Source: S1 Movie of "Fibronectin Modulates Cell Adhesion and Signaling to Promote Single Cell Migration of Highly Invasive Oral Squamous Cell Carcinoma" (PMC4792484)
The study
The authors plate two human oral squamous cell carcinoma (OSCC) lines on or in different extracellular matrix components, film them, and compare migration, adhesion and signalling.

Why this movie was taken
It is the Matrigel condition of the flat (2D) experiments; Matrigel stands in for the laminin-rich basement membrane under an epithelium. Top row (blue label): Cal27, low invasive, high E-cadherin. Bottom row (red label): SCC25, highly invasive, low E-cadherin. Left: transmitted light, labelled DIC (the methods say phase contrast, 10x objective); no fluorescent marker. Right: tracks of selected cells, followed by hand at the nucleus; the meaning of the grey shades is not stated. The printed caption swaps both rows and columns; the labels in the frames are followed here. Cells were plated for 1 h before filming. The caption says 24 h at 10 min intervals, but the clock runs from 00:00 to 30:40, apparently hours:minutes, about 20 min per frame. No scale bar.

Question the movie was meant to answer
How do the cells of each line move on Matrigel, and do the two lines differ?

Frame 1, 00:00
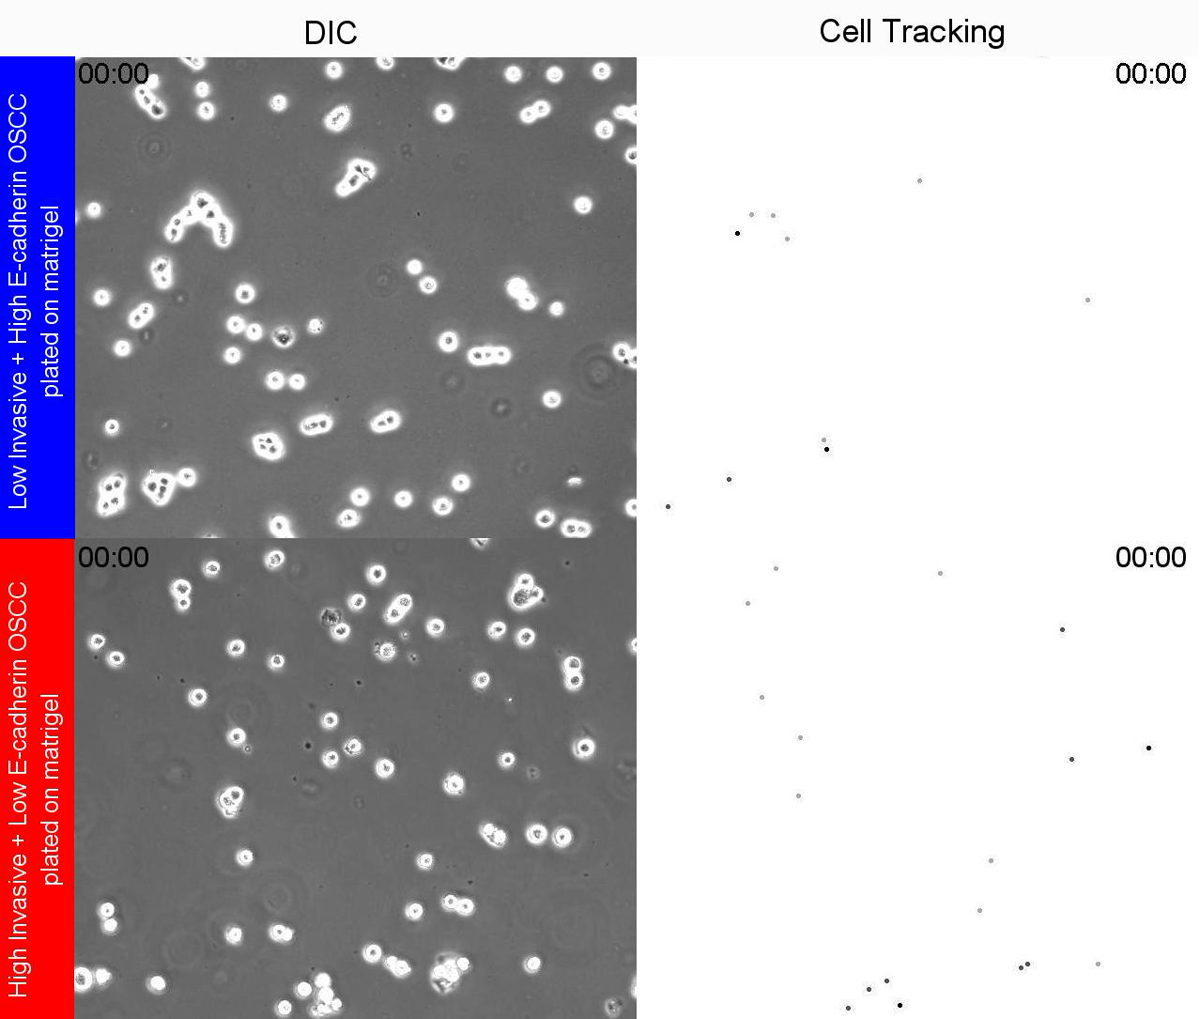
These are two lines of oral carcinoma cells meeting a substitute basement membrane. Matrigel offers laminin and collagen IV, which epithelial cells generally grip through integrins such as α3β1 and α6β4; engaged integrins let actin push out lamellipodia, while myosin contraction pulls the body forward. E-cadherin competes with that freedom by coupling the actin of neighbouring cells, so Cal27, rich in it, might be expected to move as cohesive groups, and SCC25, with little, more often as individuals. The movie tests whether that holds on this matrix.

An hour after plating, neither line has visibly spread. Nearly all cells are still round and thick, which gives them strong phase halos, and no broad lamellipodia are evident, so adhesion is probably at an early stage; the image cannot show how firmly integrins are bound. Cal27 already includes tight chains and clumps of several cells among many singles, whereas SCC25 is mostly singles and pairs with a few clusters. Those Cal27 groups may have survived dissociation or formed while settling, so they hint at stronger cohesion without proving it. A few dark, granular SCC25 cells may be damaged. The tracks are only starting points, so motility is still unmeasured.

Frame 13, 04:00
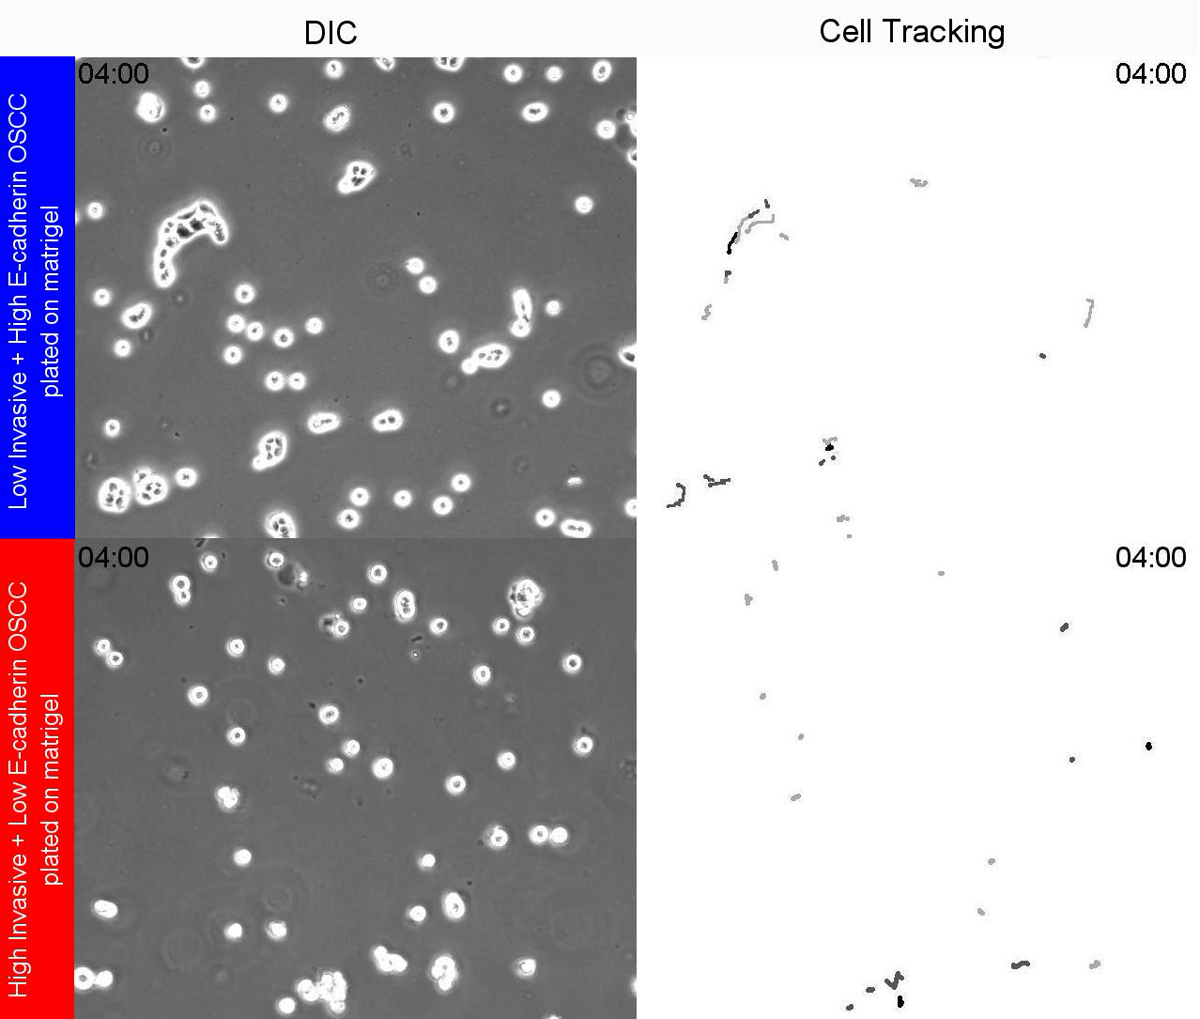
Cal27 is moving mainly within its groups, while its singles stay round and almost stationary. In the arched chain, several tracked cells slide along the arm toward a small neighbouring cluster. That cluster elongates to meet them, and by 03:00 the two form one continuous arc. Cells can evidently change places without the chain breaking, probably because E-cadherin junctions remodel while actomyosin pulls on them. Smaller clumps also change shape and shift internally. Cell contact may promote motility here, through traction shared across junctions or contact signals, though the grouped cells could simply grip the matrix better.

SCC25 has scarcely begun to migrate: most tracks remain dots, and singles neither spread nor elongate. A few cells gather into rounded clusters, so low E-cadherin does not prevent aggregation. The longest zigzag track forms largely within the first 40 minutes and then stalls, so drift of a loosely attached cell could explain it as well as crawling. One untracked, blebbing cell is the exception: it appears to shift about five cell diameters between 01:00 and 01:40, ends up held by fine threads to its neighbours, and from 02:20 a dark sphere swells at its place. Tethers dragging a poorly attached, dying cell fit this better than crawling.

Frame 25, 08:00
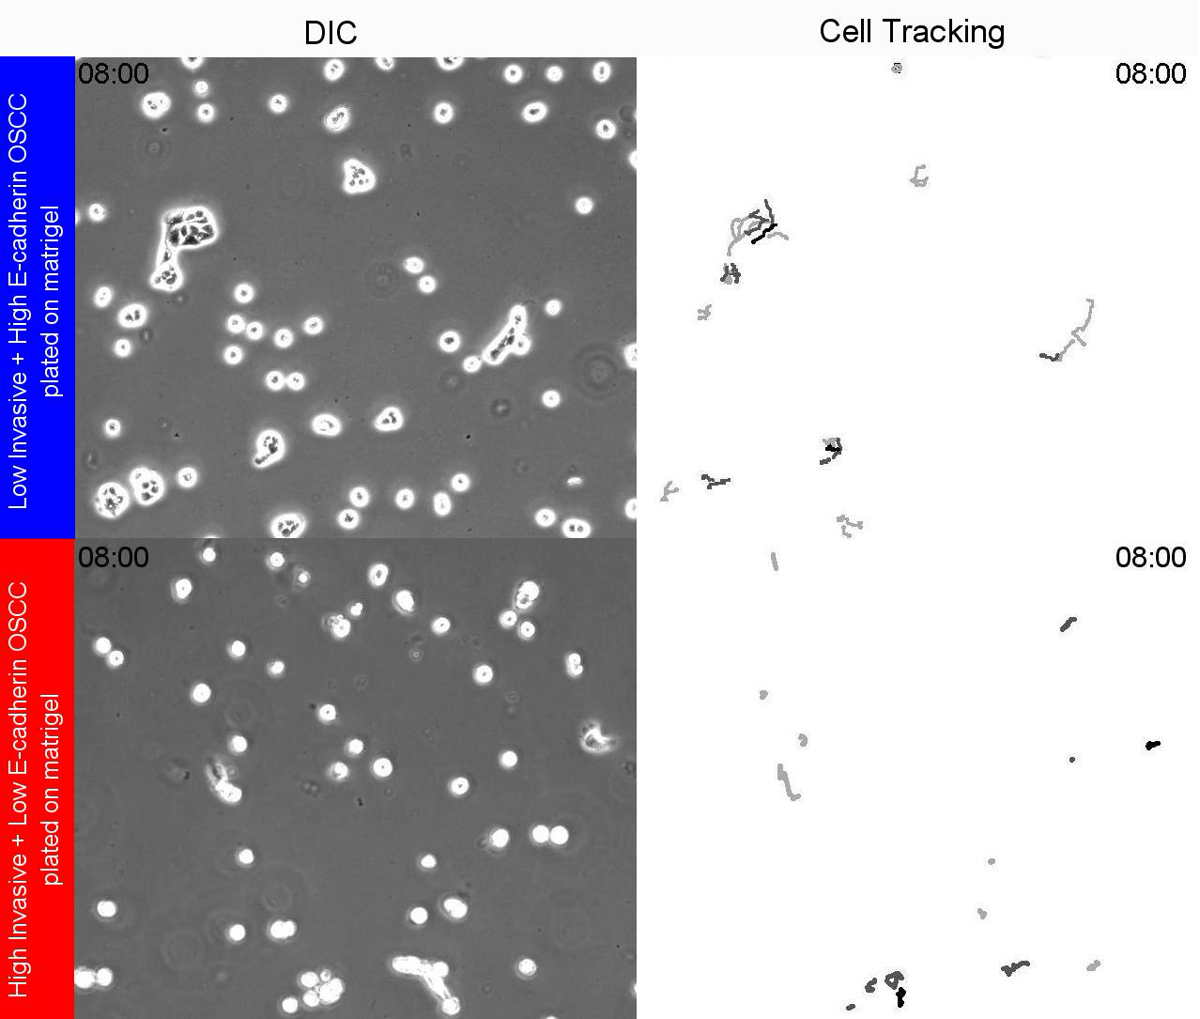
Cal27 continues to rearrange as cohesive groups. The arc shortens as cells from its arms gather into a compact upper mass, with a narrow neck leading to a smaller lower clump. Its tracks cross and fold back, so cells mix locally more than the group travels. Two neighbouring clumps elongate toward each other, join by about 06:00, then thicken into one strand. Actomyosin tension pulling across E-cadherin junctions would explain this joining and compaction, though neither is labelled. Most singles stay round and in place, which keeps the link between contact and motility.

SCC25 shows its first clear shape changes, in only a few places. Two small clusters near the bottom merge into a branched, elongated group by 07:20, and a ragged, thinner area appears beside a mid-field cluster and one cell near the edge. These could be early spreading, but blebbing or damage is possible. Most cells remain nearly still; their filled-in brightness could reflect focus drift. Some earlier tracks vanish, so visible traces cannot rank total distance.

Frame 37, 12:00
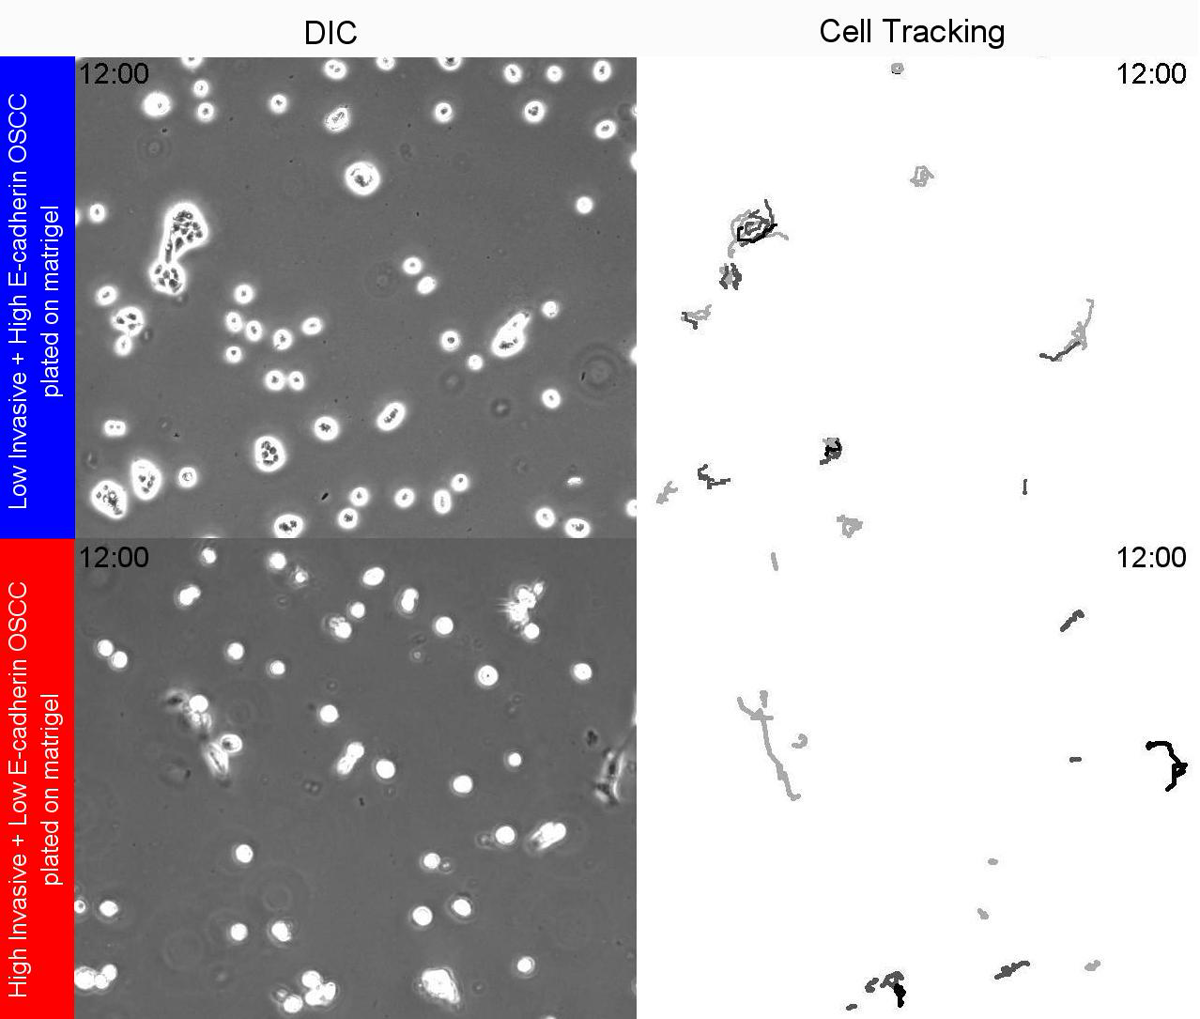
The two lines now move in clearly different ways. Cal27 groups round up and circulate: cells in the large upper mass travel in nested loops, a compact lower clump has turned about 140° in one direction since 08:00 while staying in place, and a second clump starts turning at about 10:40. The cells of a turning clump keep their arrangement, so they move together instead of merely swapping places. Junctional tension rounding the borders while cells crawl inside would explain this; breast epithelial cells in laminin-rich gels also rotate coherently [PMC9943890]. The merged strand shortens into a teardrop; most singles remain still.

In SCC25, a minority has become migratory. The ragged cell beside the mid-field cluster stretches toward a round neighbour, and its track runs to that cell by about 10:40, then past it; the edge cell elongates and follows a curved path. Sustained, directed movement makes spreading a better explanation than the damage I raised earlier. Near the bottom, one cell puts out a thin process about three cell diameters long by 10:00, swings it, and has largely retracted it by 12:00, perhaps a failed attempt to anchor. From about 10:00, one cluster has fine radiating lines, either thin protrusions or matrix strained by traction. The branched group contracts into a compact mass, so these cells can still cohere. Most others remain round, perhaps still weakly attached.

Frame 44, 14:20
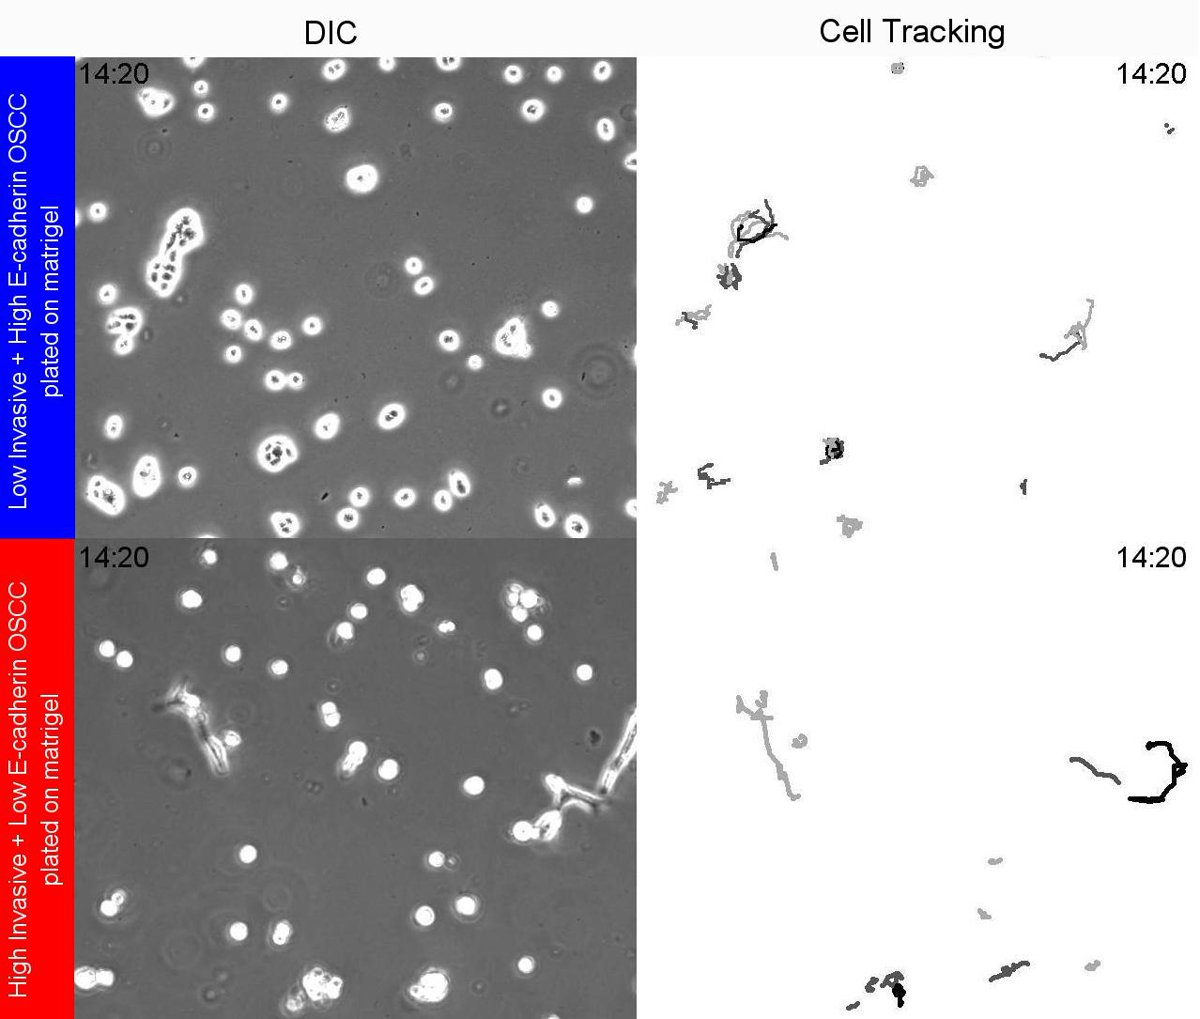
SCC25 is now building a multicellular network. The edge cells stretch into long spindles; one reaches inward and by about 13:40 meets a tracked round cell, and by 14:20 the strand also links to a pair below. That round cell had been approaching before visible contact. Round cells in the half of the field nearer the strand shift toward it by about a quarter of a cell diameter, distant ones less, which fits spindle cells pulling on a compliant matrix and dragging neighbours with it. So part of the tracked displacement may be passive, though guided crawling or fine unseen protrusions could contribute. The mid-field cells also align into a strand, while the cluster with radiating lines becomes beaded and loses most of them, so those lines were reversible. One round, isolated cell splits into two smaller touching ones between 13:40 and 14:00, probably a division, so rounded cells can still be cycling.

Cal27 keeps its cohesive mode. A second elongated cell from the large group's upper lobe lies in the neck, which widens as that lobe shrinks, so cells probably pass between lobes, and the teardrop compacts. The lower clump keeps turning, by roughly another 120°. Junctional tension still explains the compaction; most singles remain in place.

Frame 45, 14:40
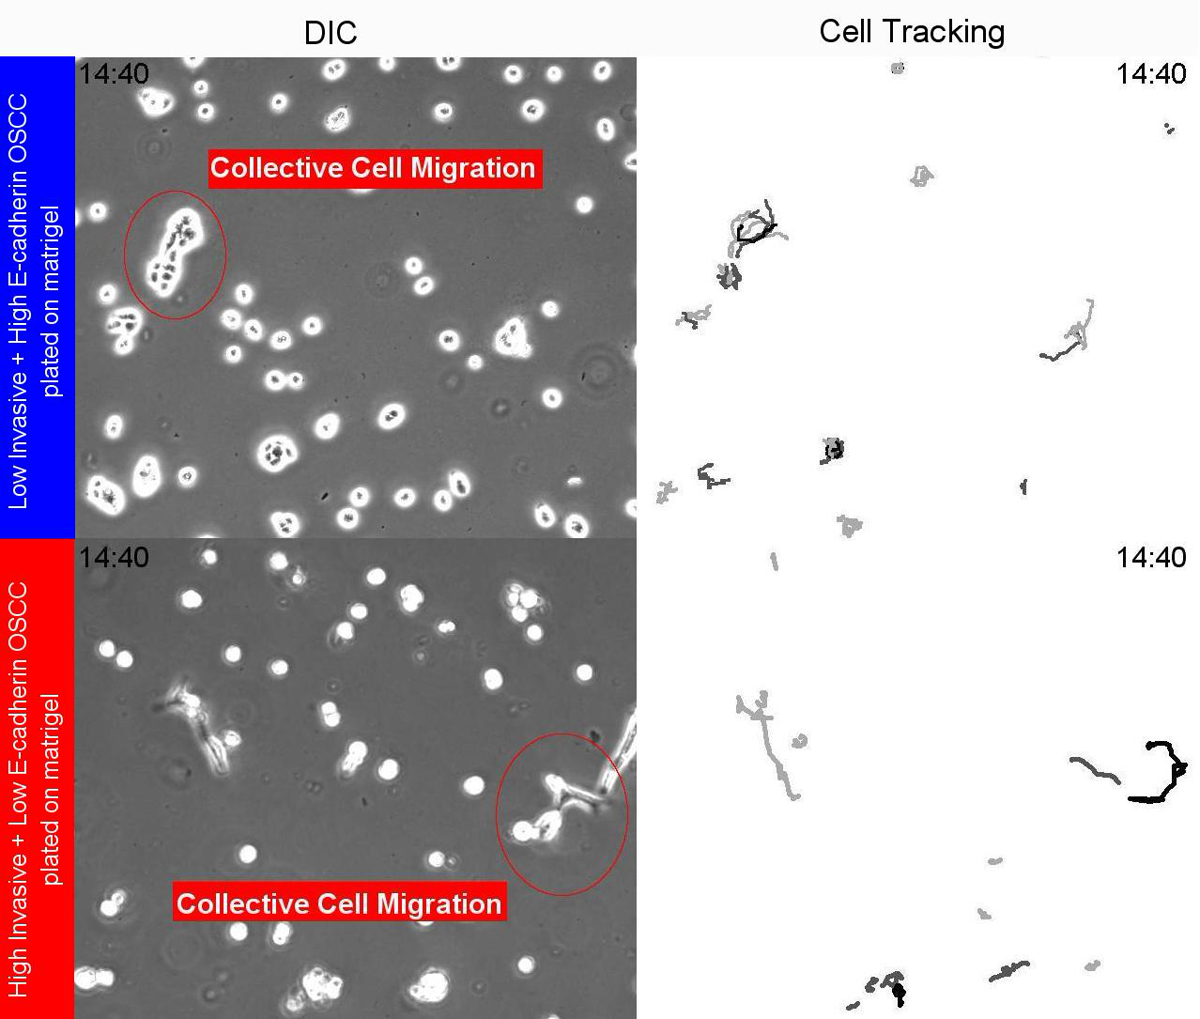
Nothing new can be read from either line here. The clock advances 20 minutes, but the cells and tracks are the same picture as at 14:20, held while labels are added. The large Cal27 group's two lobes and the SCC25 strand's links therefore look unchanged, which says nothing about how long they last.

The authors now mark both as collective migration, but the cells reached this state differently. Cal27 cells stayed in contact throughout, circulating and compacting with little net travel of the group, as strong E-cadherin junctions under actomyosin tension would allow. SCC25 cells elongated and approached from separate positions before linking, so "collective" here describes a multicellular strand that has only just assembled; whether it travels as a unit is not yet shown. Low E-cadherin evidently does not prevent such contacts. Residual E-cadherin, other cadherins or mechanical coupling through the matrix could hold the strand together, and this unlabelled movie cannot separate them. Most single cells in both lines remain round and still.

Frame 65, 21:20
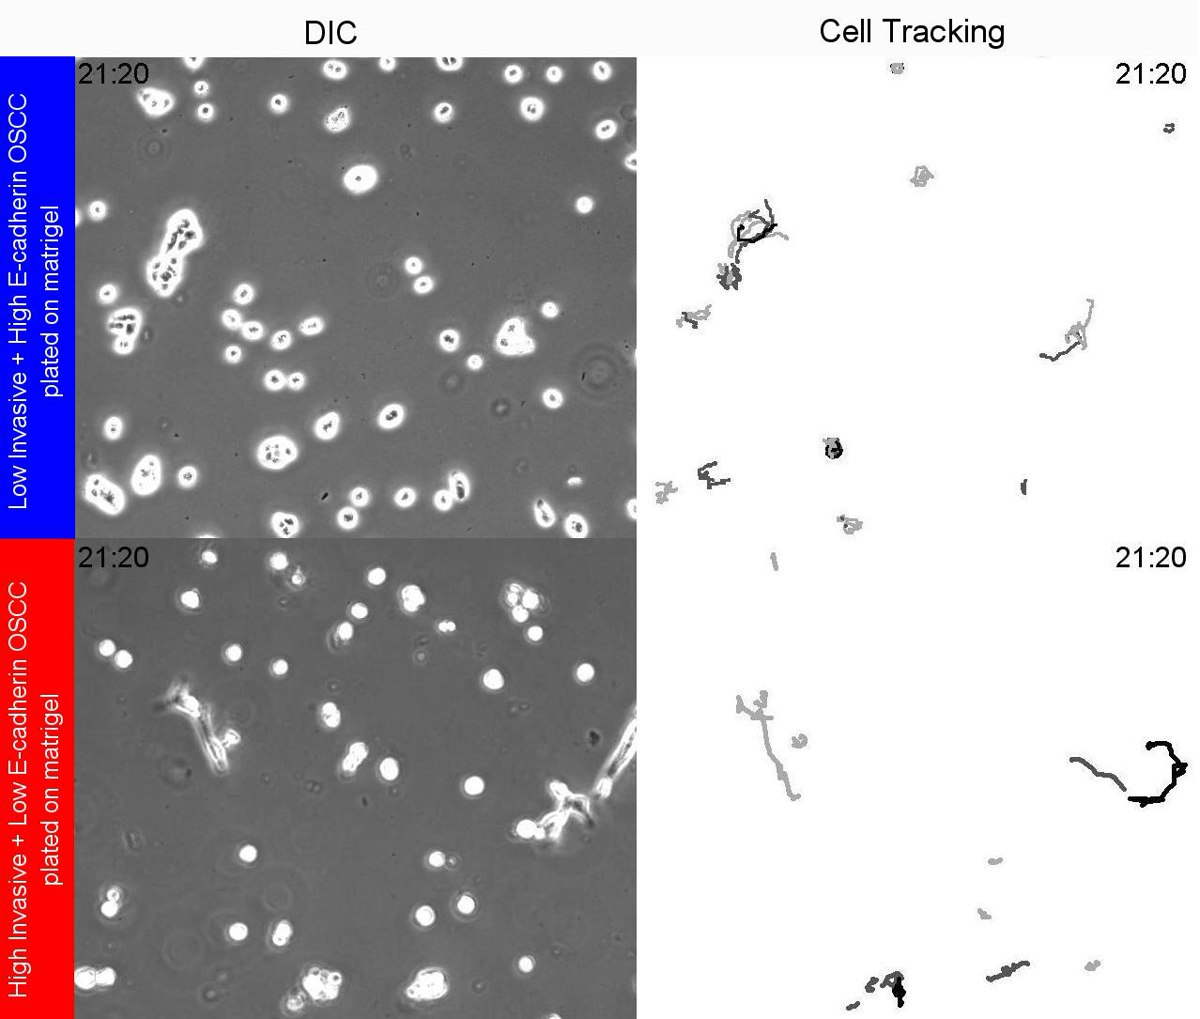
SCC25 is pulling its new network together. The gap between the edge-derived strand and the pair below closes, leaving a denser, branched junction, and the tracked cell moves further toward the spindle cell's path until their traces almost meet. Contraction of the elongated cells, transmitted through contacts or the Matrigel, would explain this convergence, though the cells may also crawl. One cell of the pair stays round, so joining the strand does not require full spreading. The mid-field strand changes little.

Cal27 changes only slightly: the large group keeps both lobes and its neck, and the smaller clumps shift their outlines and contents without travelling. Most singles in both lines remain still.

This is probably one ordinary 20-minute step. The 14:20 picture was held until 21:00 while the clock ran; removing those 6 h 40 min brings the movie's 30:40 to exactly the stated 24 h. The quick closing of the gap thus shows how fast these SCC25 cells can converge, whereas the long stillness before it was not biological.

